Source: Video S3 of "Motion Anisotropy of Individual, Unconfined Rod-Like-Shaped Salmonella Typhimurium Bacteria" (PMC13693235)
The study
The authors film single Salmonella Typhimurium swimming or drifting freely in liquid, away from surfaces, and compare each cell's displacement with the direction of its long axis. The rods are about 3 µm long and 0.8 µm wide.

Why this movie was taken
It is one of several example recordings of individual bacteria. The cells carry a plasmid for constant GFP expression, so brightness shows the cell body; flagella are not labelled. The strain is not stated for this file; probably wild type, in phosphate-buffered saline. Single panel, greyscale widefield fluorescence, with a fixed focal plane about 30 µm above the interface, so the images are 2D projections of 3D motion and cells can change apparent length or go out of focus. Probably recorded at 43 frames per second (about 23 ms per frame; 55 frames, about 1.3 s). No clock. Scale bar 4 µm.

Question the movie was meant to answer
How does the bacterium move over time, and how is its long axis oriented relative to its direction of travel?

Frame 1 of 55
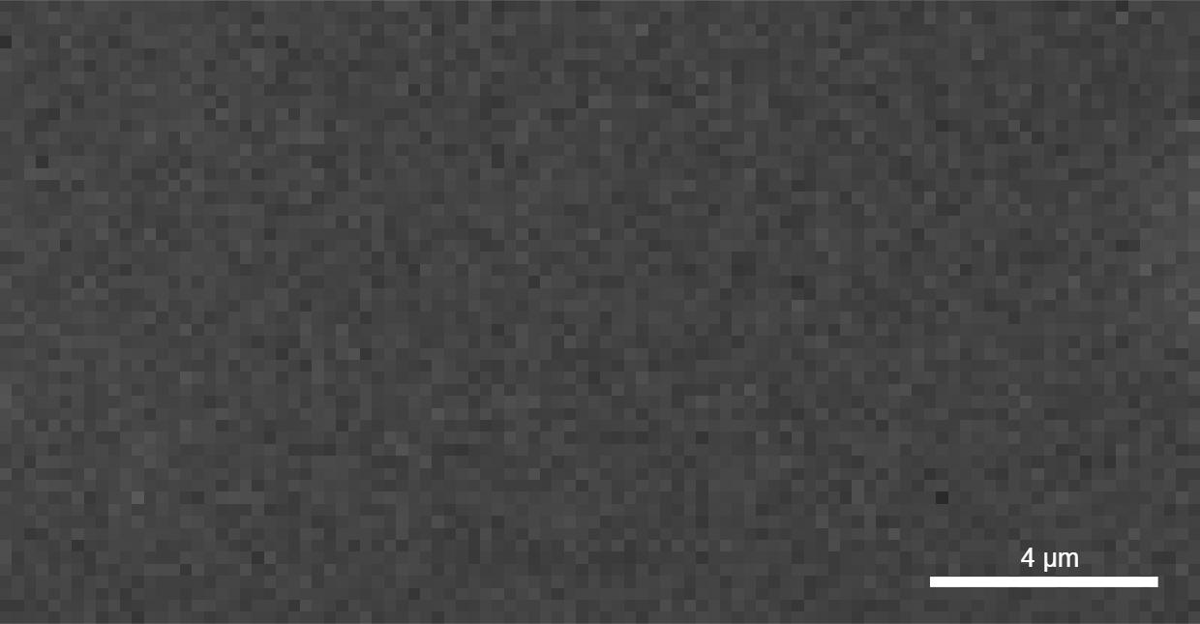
The system is a single Salmonella Typhimurium cell in free liquid, a stiff rod about 3 µm long and 0.8 µm wide, whose cytoplasm is filled with constantly expressed GFP. In motile Salmonella, ion-driven rotary motors spread over the cell body turn several long helical flagella. When the motors turn counterclockwise, the filaments gather into a bundle that pushes the rod roughly along its long axis while the body counter-rotates; when some switch to clockwise, the bundle loosens and the cell tumbles to a new heading. At this scale viscosity overwhelms inertia, so a cell stops almost as soon as thrust ends, and thermal motion then jostles it, with drag lower along the rod than across it. The experiment asks how closely travel follows the long axis, which should help separate propulsion from passive drift. The flagella are unlabelled, so their action must be inferred from the body.

At this moment no bacterium lies in the focal plane: only noisy background is present, with no rod-shaped GFP signal. A very faint brightening at one side edge might be light from a cell outside the field or focus, but it is too weak to assign. Neither swimming nor orientation can be judged yet.

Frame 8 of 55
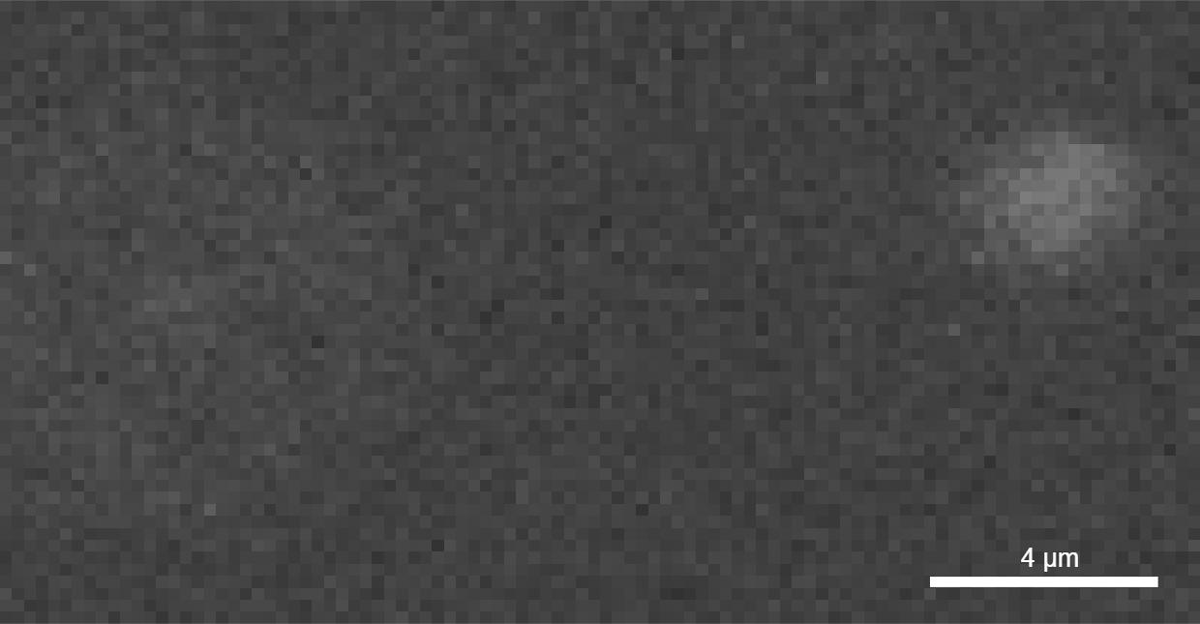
A bacterium is moving toward the focal plane, probably swimming steeply along the viewing axis. The faint edge brightening noted at the start was probably this cell, still out of focus. Over about 0.16 s, its GFP signal moves slightly into the field as a wide haze, then contracts and brightens with little further sideways shift. That pattern fits a cell coming into focus; constant GFP expression could not rise this fast.

Thermal motion would typically carry a rod this size only a few tenths of a micrometre in this time. If the defocus change reflects micrometres of depth, rotating flagella are the likely drive, although flow could contribute and the depth is not calibrated.

The signal is now slightly elongated on a diagonal, the first hint of the long axis. Remaining blur, and perhaps a steep tilt, keep heading and orientation uncertain. A broad, weak haze on the opposite side may be a second, deeply defocused cell.

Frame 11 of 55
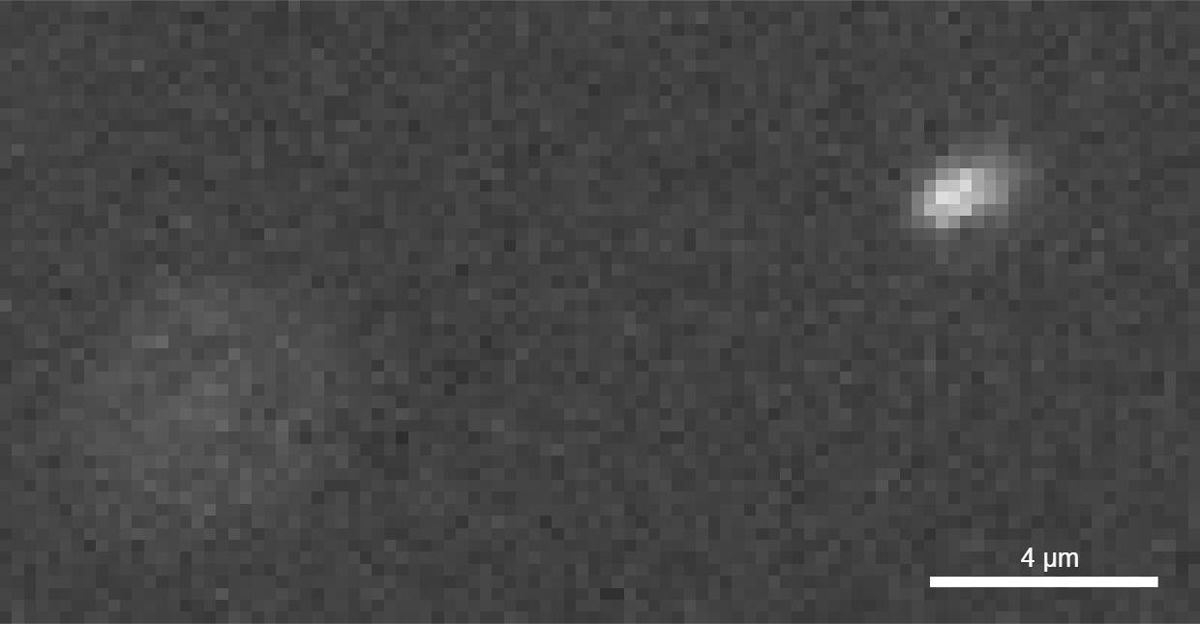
The bacterium is almost certainly swimming. In about 70 ms its body travels roughly 1.7 µm toward the opposite side of the field, a projected speed near 24 µm/s, within the range known for flagellated Salmonella. Thermal motion would carry it only about 0.3 µm. Flow alone could also move it, but that is less likely.

Its GFP signal sharpens into a short rod with a bright leading end and a dimmer trailing end. The cell is probably tilted, with its front reaching the focal plane first, which would also explain an apparent length below 3 µm. The path now has a clear sideways component, so it is less steep than I suggested earlier.

The visible axis lies roughly 30° off the projected travel direction and shifts between frames. A flagellar bundle pushing off-axis could make the counter-rotating body wobble this way, though defocus makes the early angles unreliable.

The opposite haze is becoming more compact, supporting a second cell nearing focus.

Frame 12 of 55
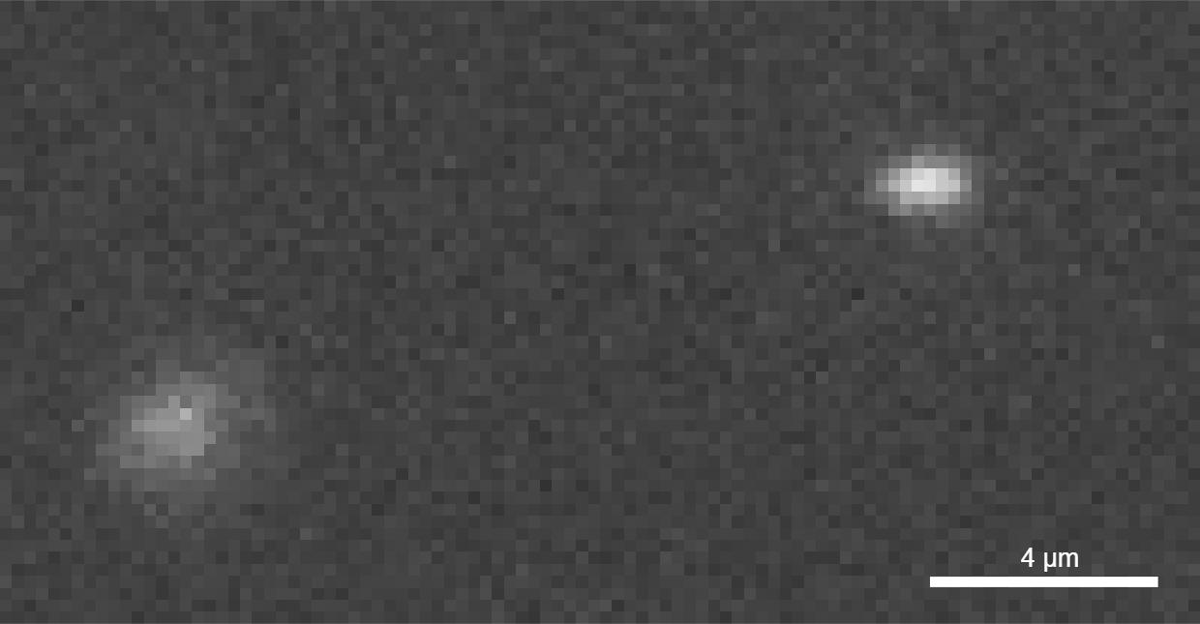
The bacterium keeps swimming while its body swings sharply around. In about 23 ms it advances roughly 0.6 µm, near 25 µm/s, so thrust looks steady. Its visible long axis turns about 20–30°, to within roughly 20° of this step's direction. Thermal rotation would typically turn such a rod only about 5° in this time, which strengthens the wobble explanation: the counter-rotating body probably precesses around an off-axis flagellar thrust. In the related E. coli, swimming bodies roll about 23 times per second [PMC12173490], so about half a turn could fit between frames if this cell is similar. Uneven defocus of the rod may exaggerate the swing, and a tumble is less likely because the cell does not slow.

The dim trailing end has evened out, so more of the rod now lies near focus, though its short projection, about 1.7 µm, suggests a remaining tilt.

The opposite haze contracts abruptly into a brighter core: a second cell is approaching focus, probably swimming steeply. Its apparent sideways shift differs from the first cell's, weakening uniform flow as the sole cause.

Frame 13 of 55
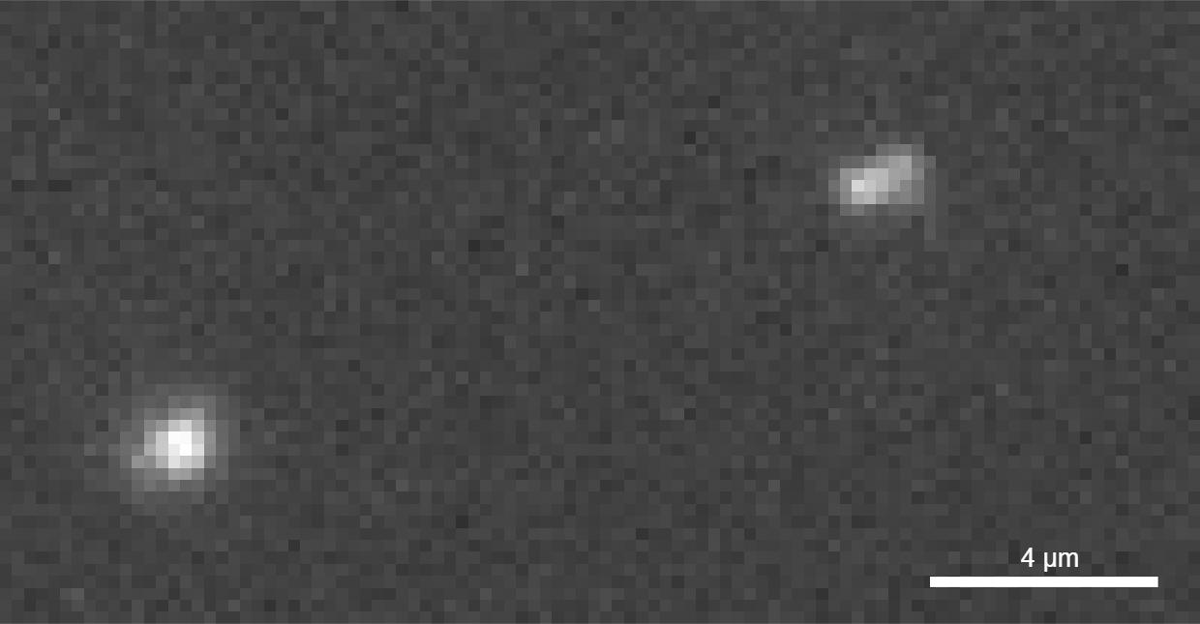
The first bacterium keeps swimming and its body swings off its path again. In about 23 ms it advances roughly 0.8 µm, a projected speed near 35 µm/s, though uneven GFP brightness makes a single step imprecise. The long axis turns another 15–25° and now lies about 20° off the nearly straight travel direction. Repeated swings larger than thermal rotation, without slowing, fit a body wobbling around off-axis flagellar thrust better than a tumble, but sampling is too sparse to establish a rhythm. The trailing half dims while the leading end stays brighter, probably because the rod has tilted in depth again.

The second cell contracts into a bright, nearly round spot about 1 µm across, as expected for a rod close to focus and seen almost end-on. It shifts sideways only about 0.3 µm, roughly across the first cell's course. With both cells now near the same plane, uniform flow cannot explain both motions, so the first cell's independent propulsion is better supported.

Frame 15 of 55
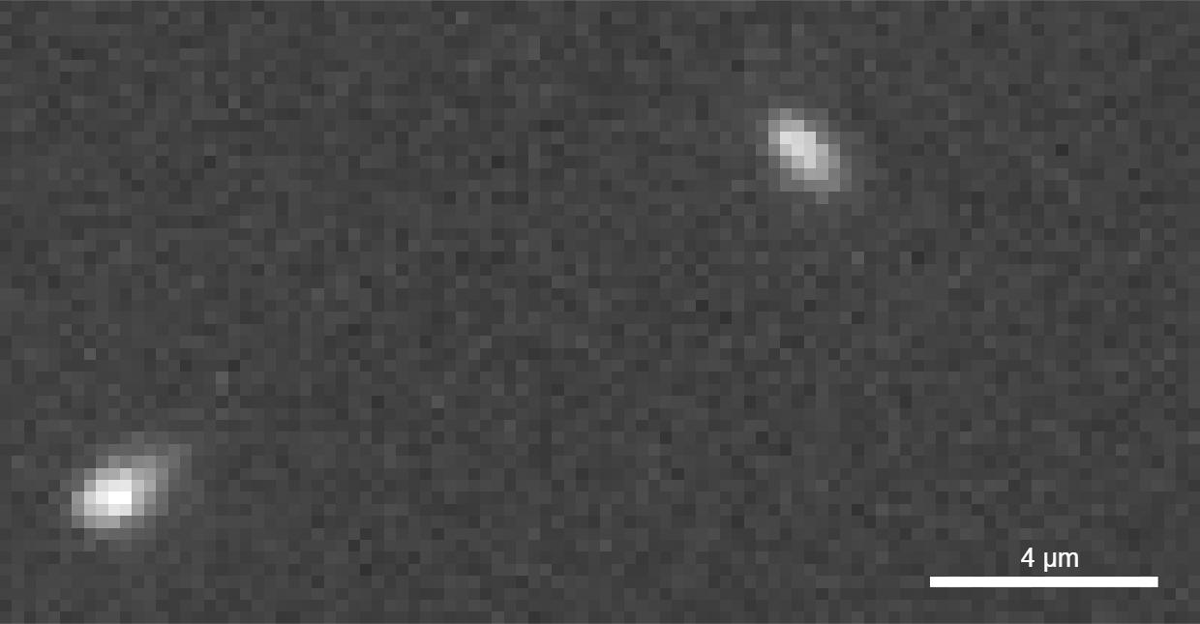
Both bacteria are probably swimming, and the first now shows how loosely its visible axis can follow its path. Over about 46 ms it travels roughly 1.4 µm, near 30 µm/s, in unequal steps of about 0.45 and 1 µm, while its projected axis turns about 115° if it keeps one sense. It lies almost broadside to its travel halfway through, then about 25° off it. Thermal rotation would give only around 7°. A rod precessing around a thrust axis tilted in depth could produce this large projected swing, consistent with its shortened image. The path also bends slightly, so partial bundle loosening remains possible, and sampling leaves the turning sense ambiguous.

The second cell first broadens and dims with little displacement, probably changing tilt and losing focus, then moves about 1.2 µm in the next 23 ms. Its sharp leading end and fading rear suggest a tilted rod aligned closely with its travel. Part of that jump may reflect refocusing. The cells' paths diverge by roughly 60°, which again excludes uniform flow as the sole cause, though both could share some drift.

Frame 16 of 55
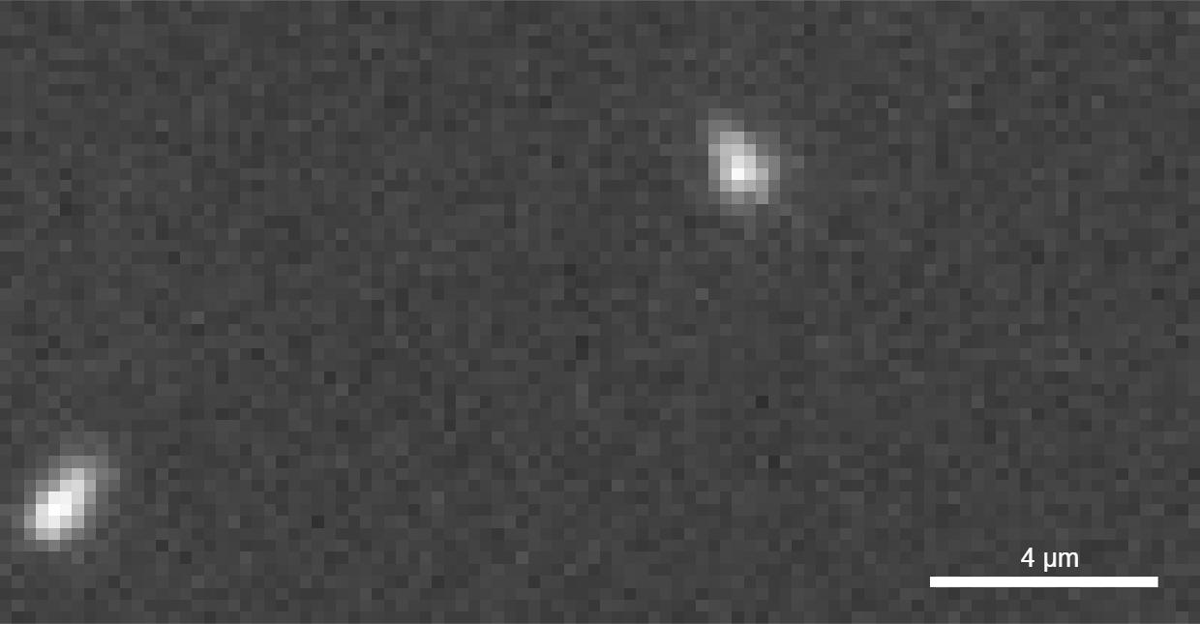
Both bacteria still seem to be swimming, but part of this step may be shared drift. In about 23 ms the first advances roughly 1.1 µm and the second 0.9 µm, projected speeds near 50 and 40 µm/s, in nearly parallel directions. That agreement weakens the earlier argument from diverging paths, at least for this step. Uneven GFP brightness along the tilted rods may also inflate these single-step speeds.

Uniform flow would carry the cells without turning them, yet both axes turn. The second rod's axis swings about 25°, from close to its travel direction to roughly 45° off it, too far for thermal rotation in this time. It probably wobbles around off-axis flagellar thrust as the first does, and its more even brightness suggests that more of the body has come into focus.

The first rod shortens and its bright end shifts rearward, consistent with a further change in depth tilt. Its axis now lies about 70° off its path, so it again travels nearly broadside without slowing.

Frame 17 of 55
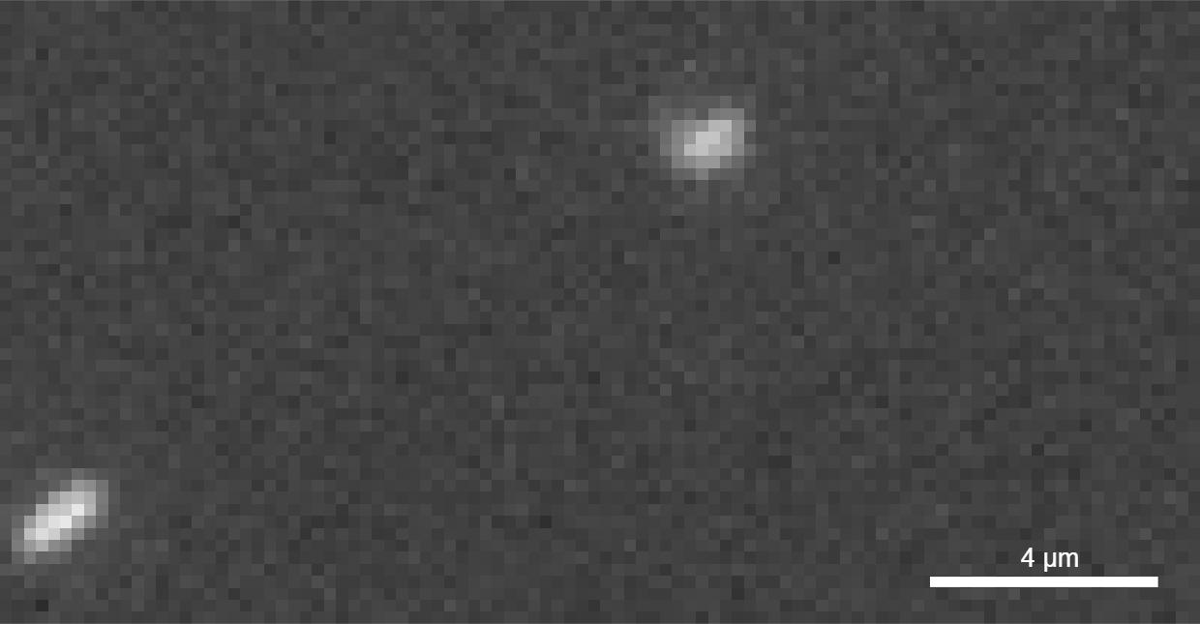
Both bacteria are probably still swimming, each on its own course. In about 23 ms the first travels roughly 0.7 µm, near 30 µm/s, and the second only about 0.25 µm. Their headings now differ by roughly 120°, so the shared drift suggested in the last step cannot explain most of this motion. The second cell's earlier 0.9 µm step was probably inflated by refocusing.

The first rod's projected axis turns about 80° and now lies roughly 55–60° off its travel, a little less broadside than in the last step. Off-axis flagellar thrust, which can carry the body along a small helix, could produce both the swing and the bent path, although a brief bundle disturbance is also possible. Its GFP signal dims and softens, probably as the rod tilts or leaves focus, so this angle is uncertain.

The second rod is sharper and more evenly bright along its length, with both ends near focus. Its axis turns about 15–20°, but its displacement is too short to give a reliable angle against travel.

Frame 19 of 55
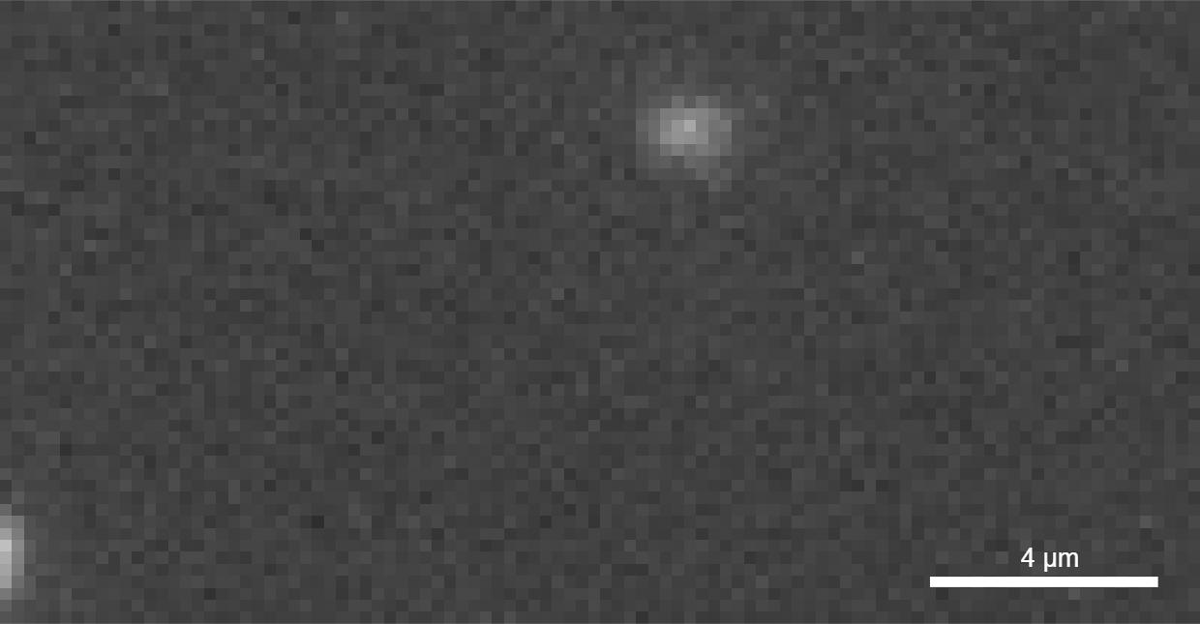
The first bacterium has lost much of its sideways motion, probably because it is turning into the depth axis or because its flagellar bundle is briefly disturbed. Its body shifts only about 0.15 µm in 23 ms while the visible axis swings about 70°. It then moves about 0.5 µm on the same heading as its last full step, as its GFP signal becomes a dim, nearly round blur. Earlier I disfavoured a tumble because the cell did not slow; turning with a stall now makes one more plausible, although resuming the same heading argues against a completed reorientation so far. Steep swimming out of focus would look similar, and the blur leaves the position and axis uncertain.

The second bacterium is probably still swimming. Its trailing end advances roughly 0.5–0.7 µm per step as the cell leaves the field, so the first cell's slowing is not a shared flow change. Its axis first turns about 20° away from its path, to perhaps 50–60° off it, consistent with continued wobble; afterwards too little of the rod remains visible to judge.

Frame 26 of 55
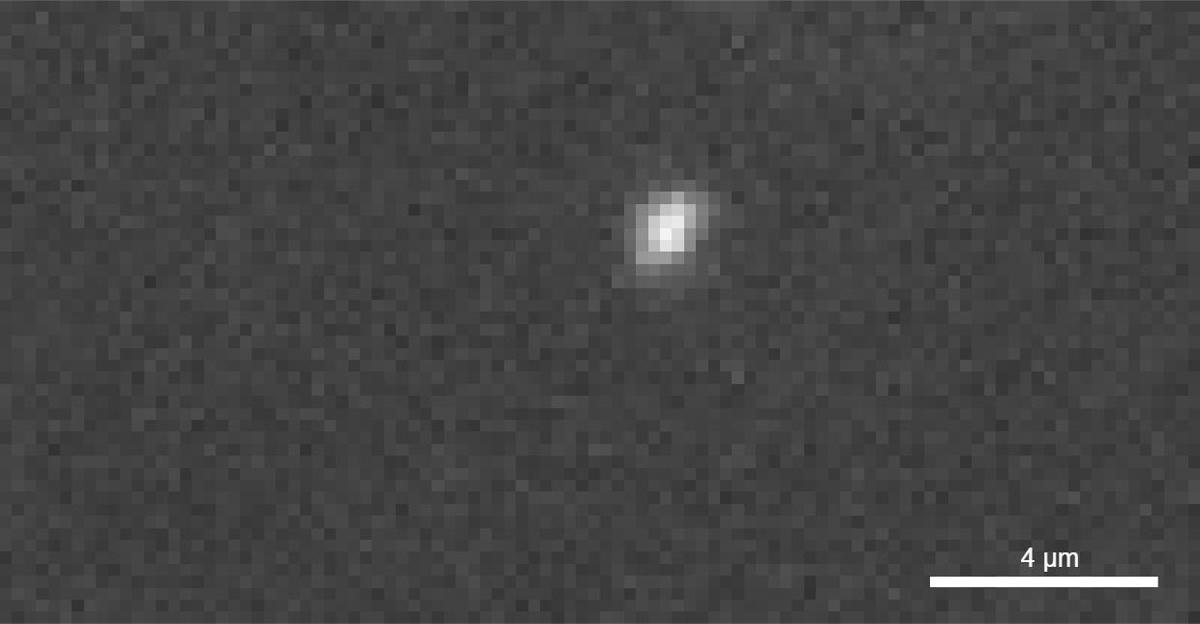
The remaining bacterium keeps turning actively while hardly travelling sideways, then moves off abruptly on a new course. For about 140 ms its body shifts a net 0.7 µm, roughly 5 µm/s and not far above thermal jostling. Meanwhile its visible axis swings 60–80° in several 23 ms steps, whereas thermal rotation would give about 5°. Flagellar motors are therefore probably still turning the body. A disturbed bundle could do this: E. coli tumbles last about 0.1 s [PMC8291660]. So could steep swimming with the rod precessing around a depth-directed thrust axis. The rod regains focus during the pause, so depth motion remains possible, and its 1.8–2 µm image still implies tilt.

In the final step the body moves about 1.1 µm, nearly across its preceding axis and roughly at right angles to the course it held before the pause. That change of course would fit a tumble, though it is seen only in projection. Thrust has probably regained a sideways component, although the shorter, brighter image suggests that retilting may inflate the 50 µm/s estimate. The new axis lies roughly 25–30° off this step.

The second bacterium has left the field. A faint, broad haze now lies along another edge, probably a third cell well out of focus.

